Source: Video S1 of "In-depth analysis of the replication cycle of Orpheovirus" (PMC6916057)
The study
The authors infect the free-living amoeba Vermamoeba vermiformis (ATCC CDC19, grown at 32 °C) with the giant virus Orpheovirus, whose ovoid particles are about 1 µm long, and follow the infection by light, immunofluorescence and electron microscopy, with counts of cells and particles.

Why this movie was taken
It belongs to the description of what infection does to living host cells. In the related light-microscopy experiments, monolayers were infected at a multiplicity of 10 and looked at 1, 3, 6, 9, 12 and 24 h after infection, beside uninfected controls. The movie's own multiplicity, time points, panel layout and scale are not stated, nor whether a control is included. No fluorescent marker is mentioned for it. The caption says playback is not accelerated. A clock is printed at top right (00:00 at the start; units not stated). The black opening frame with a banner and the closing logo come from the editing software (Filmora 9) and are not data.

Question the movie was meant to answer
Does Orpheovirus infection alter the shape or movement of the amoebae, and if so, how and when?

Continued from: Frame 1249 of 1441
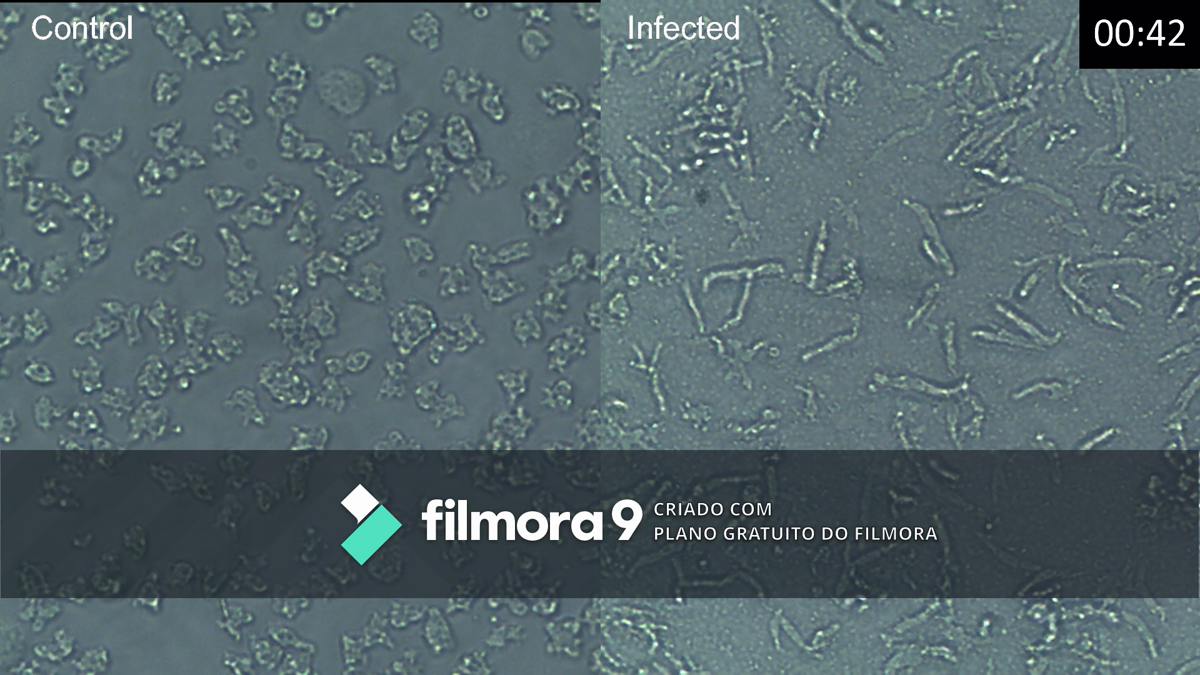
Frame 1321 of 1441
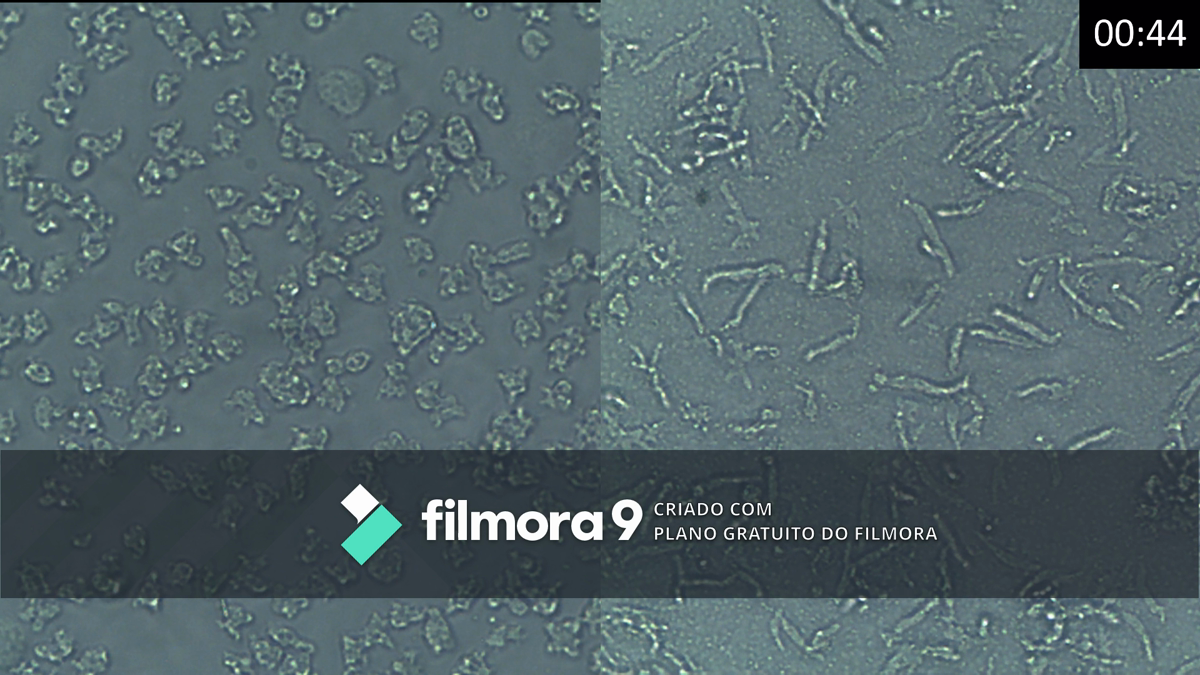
The infected amoebae continue rocking about partial attachments, but the changes over these two to three seconds are small. The rod above a long horizontal cell keeps its lower end nearly fixed while its upper end swings over to meet the tip of the hinged pair, a steady turn of some 15 degrees. The pair narrows again after its last opening, mainly because its upper arm flattens. This opening and closing fits two loosely tethered bodies better than a cell progressively changing shape. Another rod, under a second horizontal cell, leans further over, while the short rod turns slightly steeper.

Contact between neighbours here seems to come from swinging free ends, with no sign of fusion or deliberate approach. The granules keep their slow common drift, which is too slow and too uniform to account for these swings unless raised ends meet faster fluid, so cortical tension stays a serious candidate. The controls remain in place with little change of outline over so short a time, so the difference in anchorage persists, still without infected cells crawling or lysing.

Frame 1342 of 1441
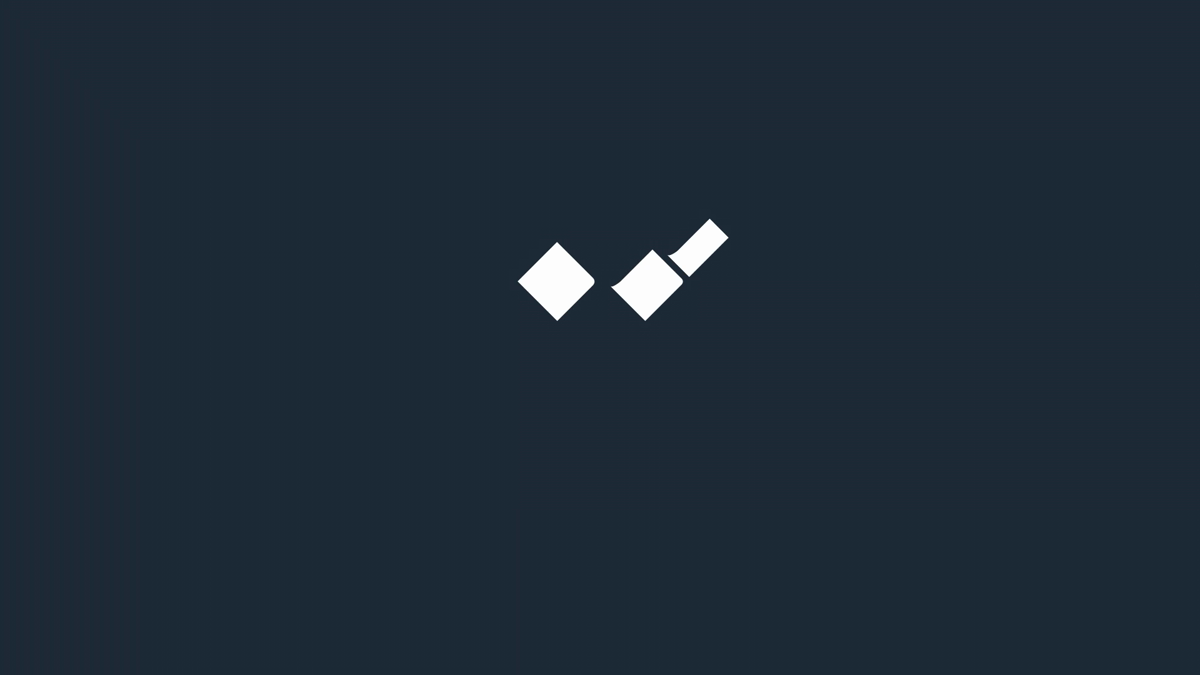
The amoebae can no longer be followed, because the live recording has given way to the closing logo. Nothing here shows the infected cells lysing, detaching or recovering.

When last seen, with the clock at 00:44, the infected cells were still narrow rods, many swinging about partial attachments, while the lobed controls kept their places and reshaped slowly. Infection therefore accompanies a marked difference in shape and probably weaker or more localised adhesion. Virus-induced changes in cortical actin or adhesion could produce both, but culture density and flow above the focal plane remain alternatives with one field of each.

I leaned too much on the absence of crawling in infected cells: the controls did not visibly crawl either, so less than a minute of recording cannot show that infection stops locomotion. Nor can it show when the rod shape arose, since the infection stage is unstated and no cell was seen converting from lobed to elongated.

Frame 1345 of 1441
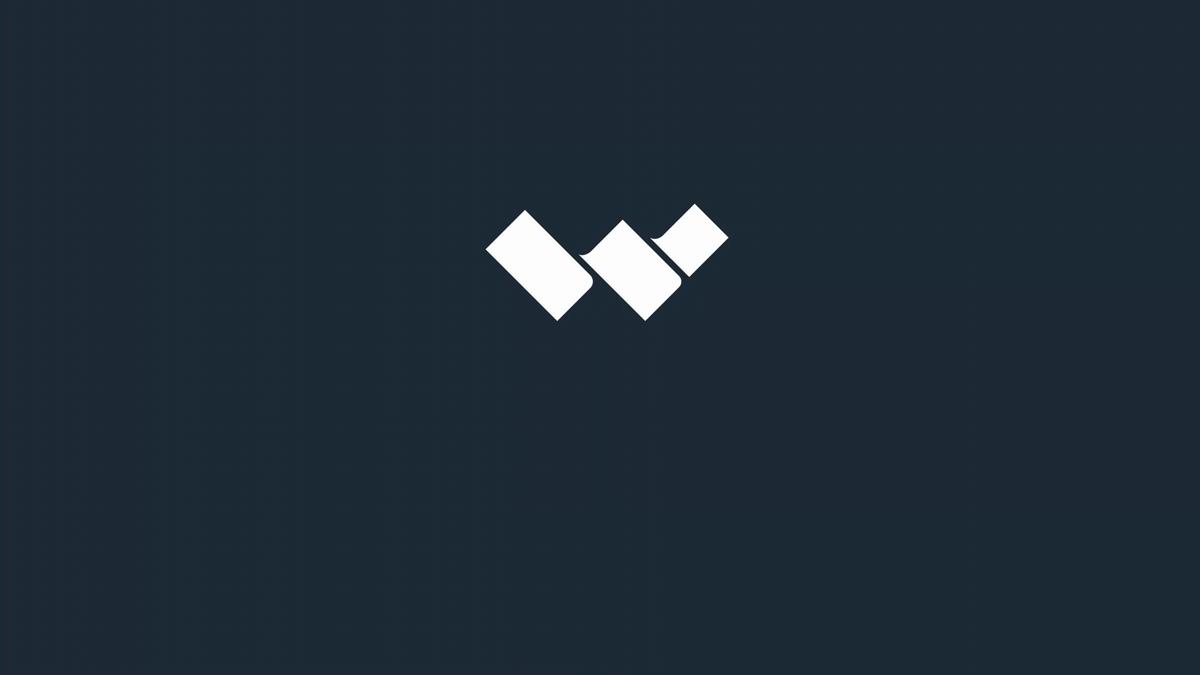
No amoeba is in view, only the closing logo, so this interval says nothing new about the infection, and the state last seen at 00:44 remains the end of the evidence: narrow infected cells rocking about partial attachments beside lobed controls that stayed in place.

What drives that rocking is still open. If the virus had weakened adhesion while leaving the cortex stiff, the rods would swing passively in any flow; if cortical actin and myosin were still pulling, the cells should go on bending in still medium or lose that motion when actin is blocked. The granules moved too slowly and too uniformly for flow in the focal plane to be the whole answer, but flow higher up was not recorded. Following the same cells from the moment of virus addition would be needed to show when the lobed form gives way to the rod, if it does.

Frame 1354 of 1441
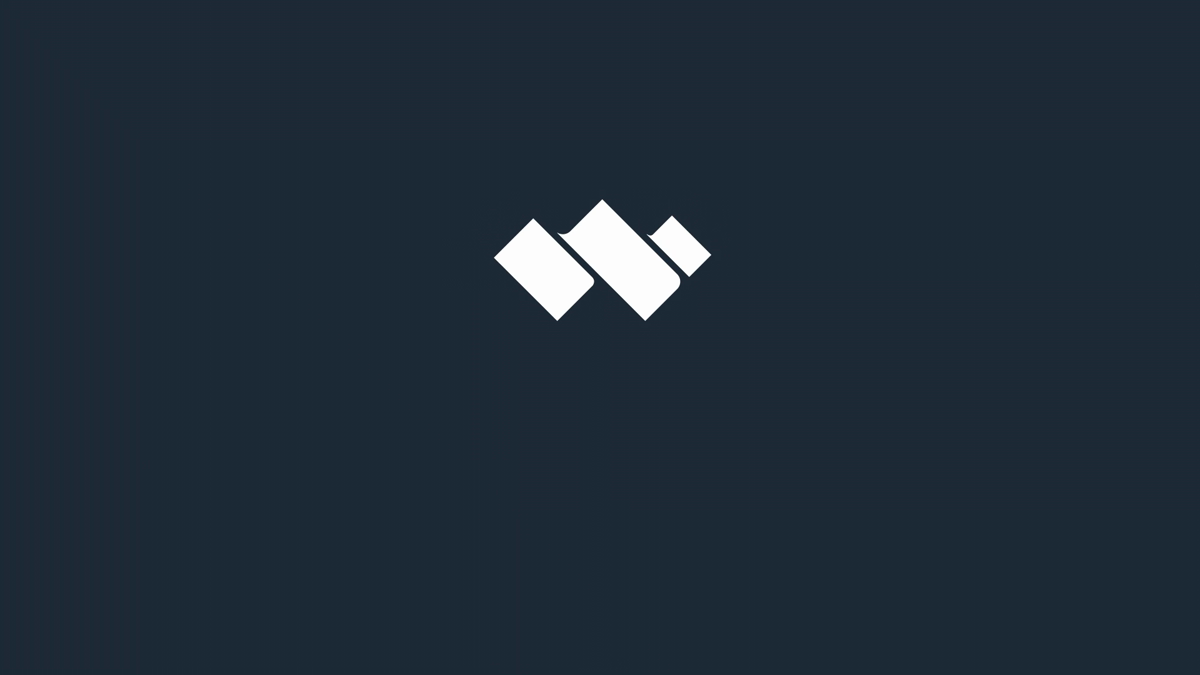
The amoebae remain out of view behind the closing logo, whose animation is not biological, so nothing is added about their shape, adhesion or survival after 00:44.

One caution applies to the comparison already made. I read the controls' hold on their places as broader attachment, but a spread, flattened cell also lies low, where fluid near the substrate moves slowest, while a narrow rod with a raised end may reach faster flow. The granules report only the plane in focus, where the drift was slow. A stronger current above that plane could therefore rock infected cells and spare controls even if each adhesion site were equally strong. The difference in shape is the firmer finding, and weaker adhesion is an inference from it and from the rocking.

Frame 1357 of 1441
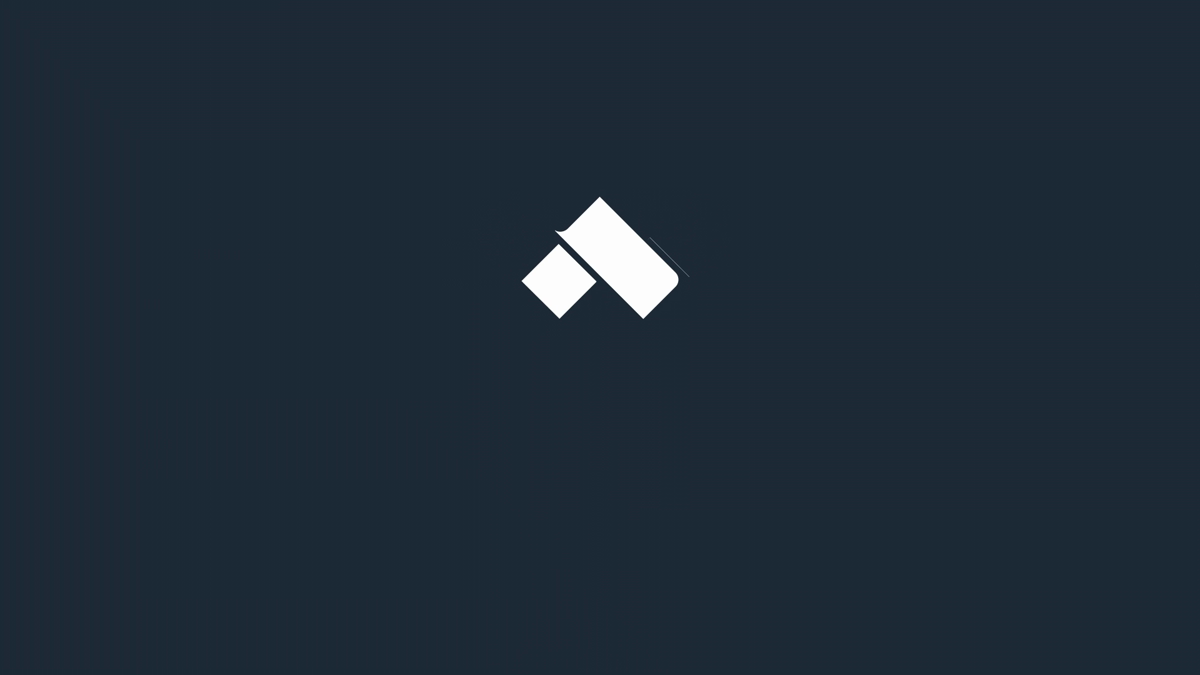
The amoebae are still out of view behind the closing logo, so this interval adds nothing about how infected or control cells behave after 00:44.

The movie shows a difference between two fields, and no cell was seen converting from one form to the other. Because the motile trophozoite of this species is normally an elongated cylinder, as known from other work (PMC9116030), the infected rods could owe their form partly to culture conditions rather than to the virus acting on the cortex.

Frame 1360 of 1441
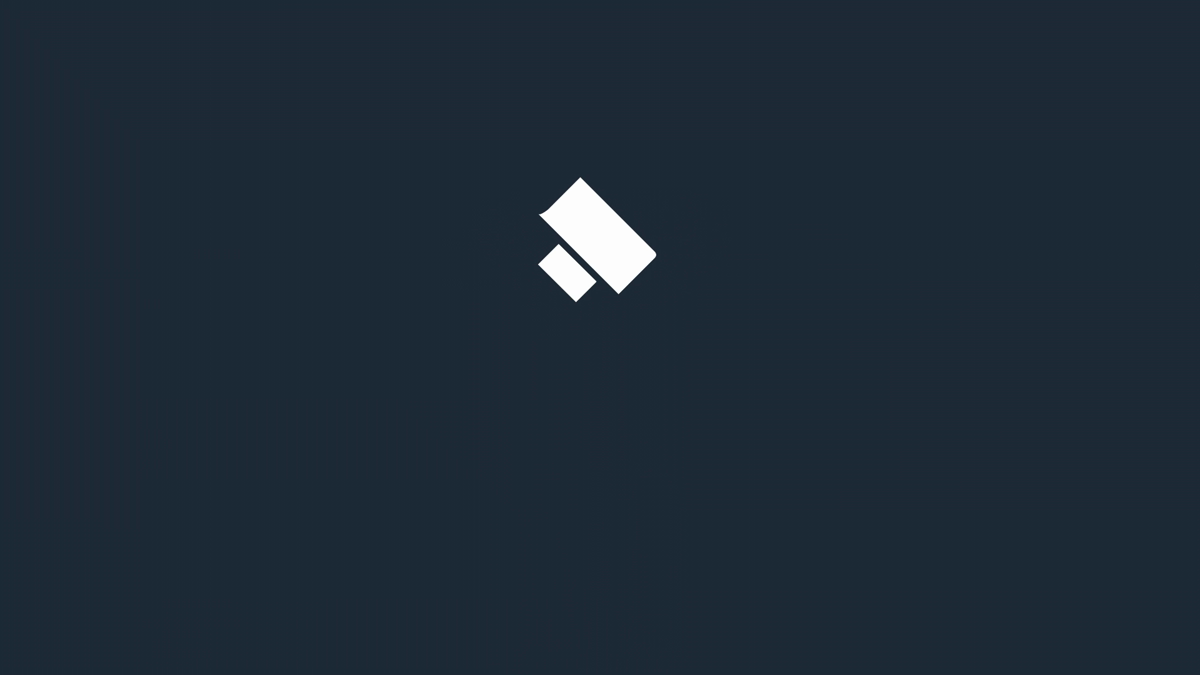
No amoeba is in view, only the closing logo, so this interval shows nothing about the cells after 00:44.

One assumption in my earlier notes needs loosening: I called each rod an infected cell, but the label identifies the culture, and no virus factory or virion could be made out inside any of them. At the multiplicity of 10 used in the related experiments, random uptake would leave almost no cell without a particle, but this movie's multiplicity is not stated, and particles taken up need not all start an infection. The uneven anchorage among the rods could therefore reflect cells at different stages, a few that escaped infection, or ordinary variation in adhesion.

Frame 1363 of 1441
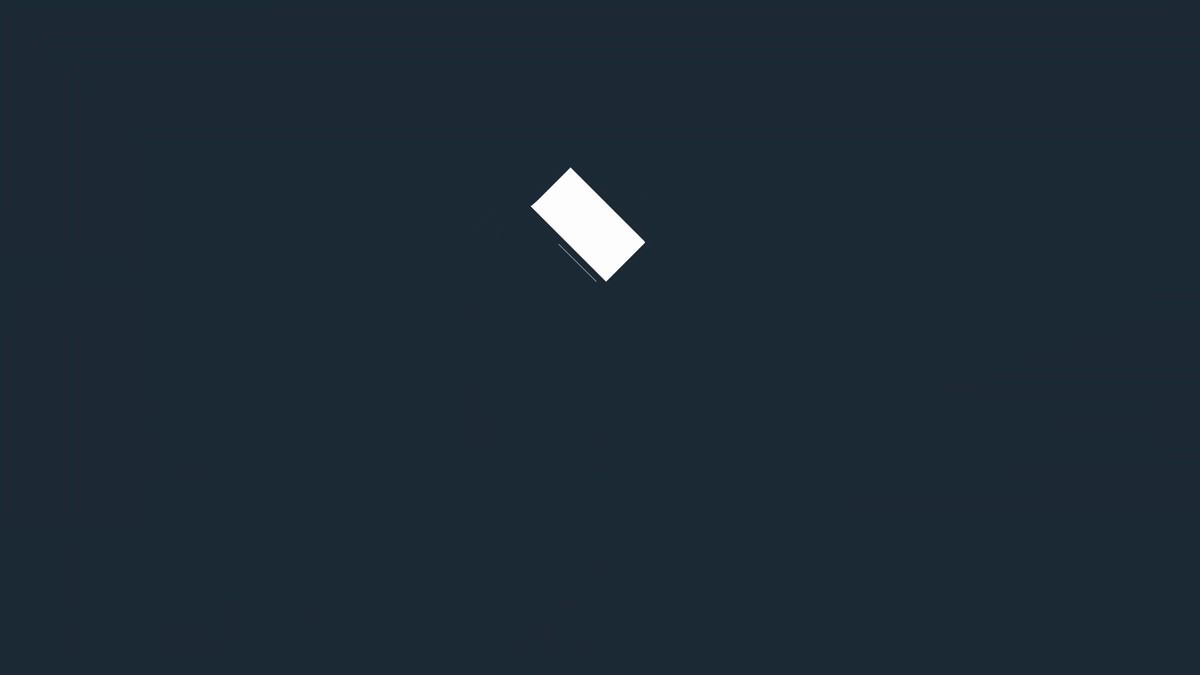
The amoebae stay out of view behind the closing logo, so this interval shows nothing about their shape, adhesion or survival, and the last evidence remains the rods rocking beside lobed controls that stayed in place at 00:44.

I noted more than once that no cell in the infected culture lysed, but that says little about how harmful the virus is. In other work Orpheovirus takes 24 to 38 hours to burst this host completely (PMC5786535), so a recording of under a minute would probably miss most lysis even in a culture that was dying. Intact rods are therefore compatible with an early infection, a late one before the cells burst, or cells that never became productively infected.

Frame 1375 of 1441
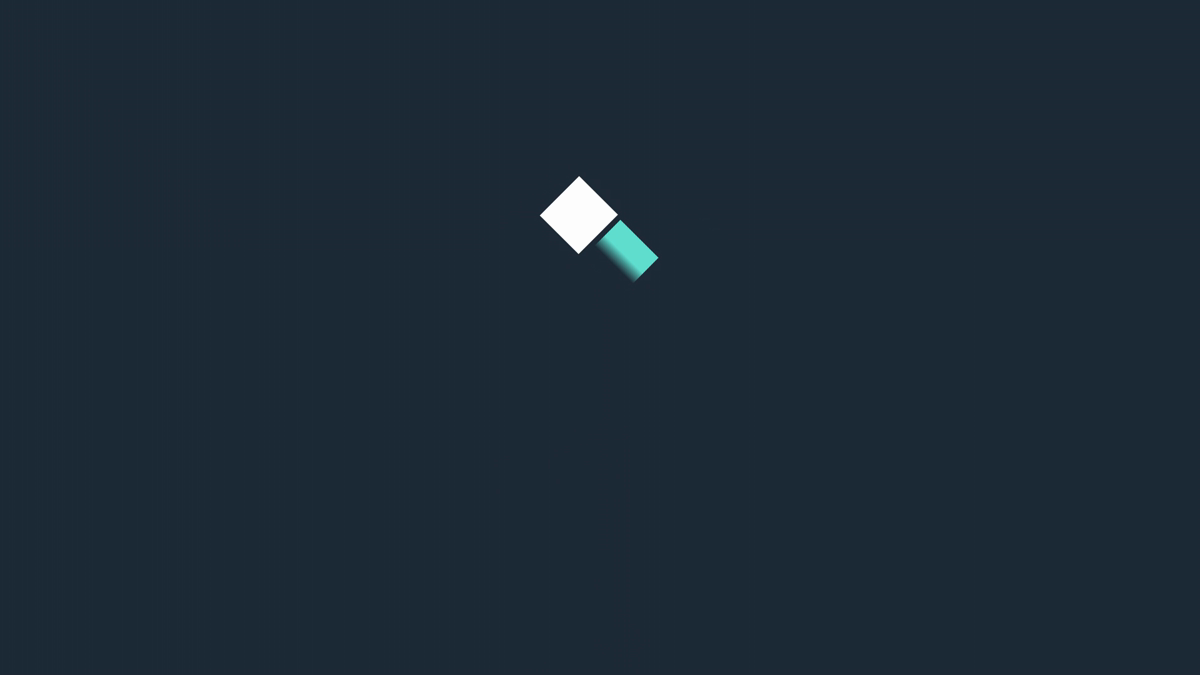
No amoeba is in view, only the closing logo, so this interval shows nothing new about the cells. The last evidence is still the narrow rods of the infected culture rocking beside lobed controls that stayed in place at 00:44.

Rounding deserves a careful reading. A rod tipped on end and a cell pulled round by its own cortical tension can both look compact and bright in a single focal plane. The two rods that shrank to compact bodies near 00:30 later lay down and lengthened again, so tipping is the likelier reading for them. For any that stayed compact until the recording ended, rounding from failing adhesion or early encystment remains possible, and a view through several focal planes would be needed to tell these apart.

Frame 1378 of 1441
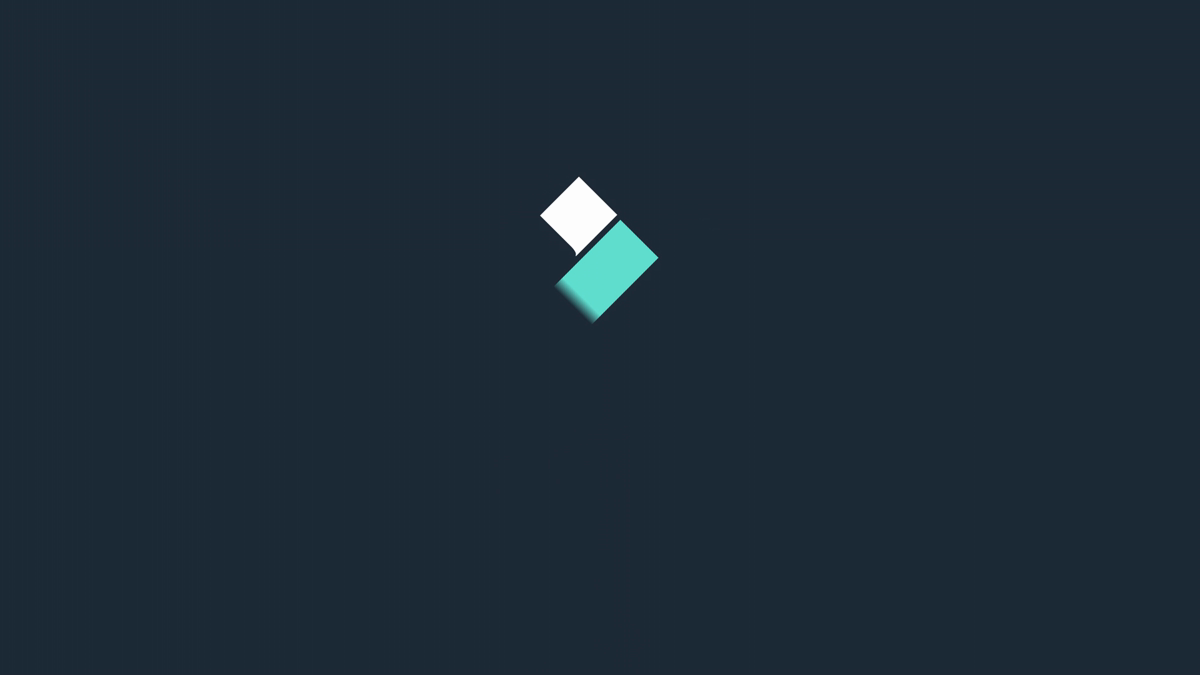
No amoeba is in view, only the closing logo, so this interval shows nothing about the cells, and the comparison still rests on the rods of the infected culture rocking beside lobed controls that stayed in place up to 00:44.

The granules between the rods act as tracers for the passive explanation. Many are free: they jitter, and share a slow drift in one direction throughout the recording, at roughly 1% of a long rod's length per second. The faster free ends covered some 4 to 7% per second, in various directions and sometimes against the drift. Flow in the focal plane is thus unlikely to drive the rocking alone, and force from the cells' own cortex gains support. The driver remains undecided, because raised ends may sit in faster fluid that the granules in focus do not report.

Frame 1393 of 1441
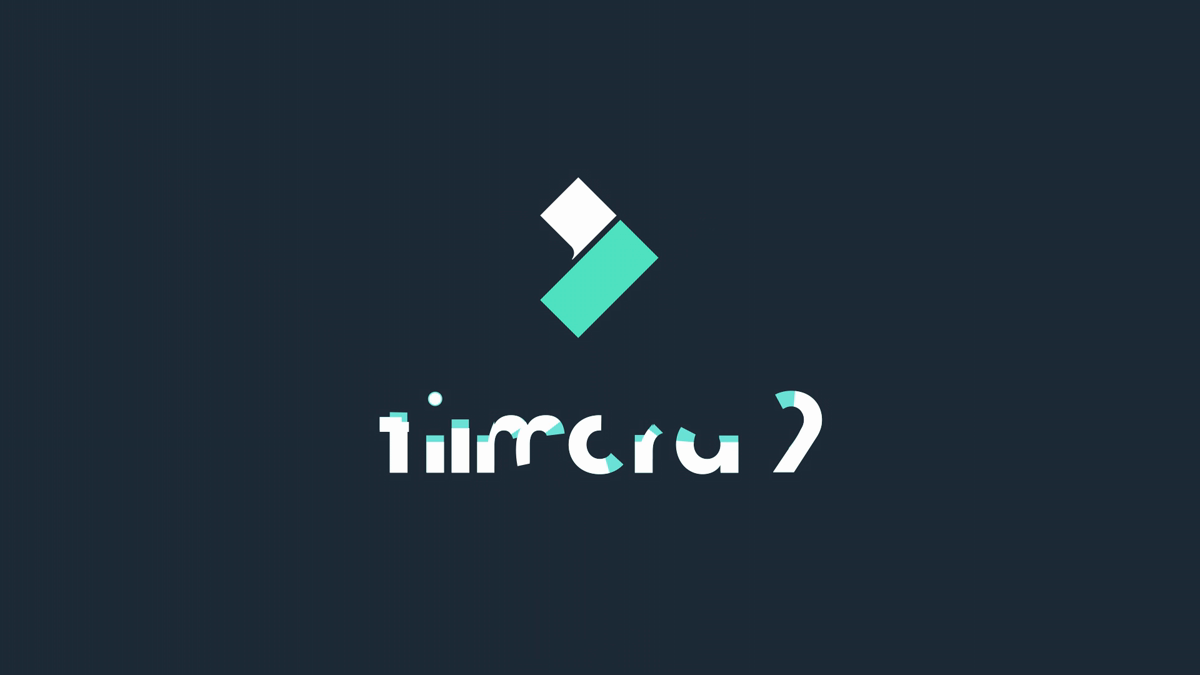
No amoeba is in view, only the closing logo, so this interval adds nothing about the cells. The evidence still ends at 00:44, with rods of the infected culture rocking beside lobed controls that stayed in place.

The quietness of the controls deserves more doubt than I gave it. I read it mainly as firm attachment, but healthy trophozoites of this species are known to crawl. The controls were not inert: protrusions came and went slowly, so that their outlines overlapped by about nine tenths after six seconds and three quarters after forty-three. Their actin is therefore probably working, but slowly. The culture was grown at 32 °C, and the temperature during filming is not stated. If the dish had cooled, protrusion would probably have slowed, and crowding could hold cells in place as well. The controls are therefore a reference for shape in this field, but a weak one for normal motility.

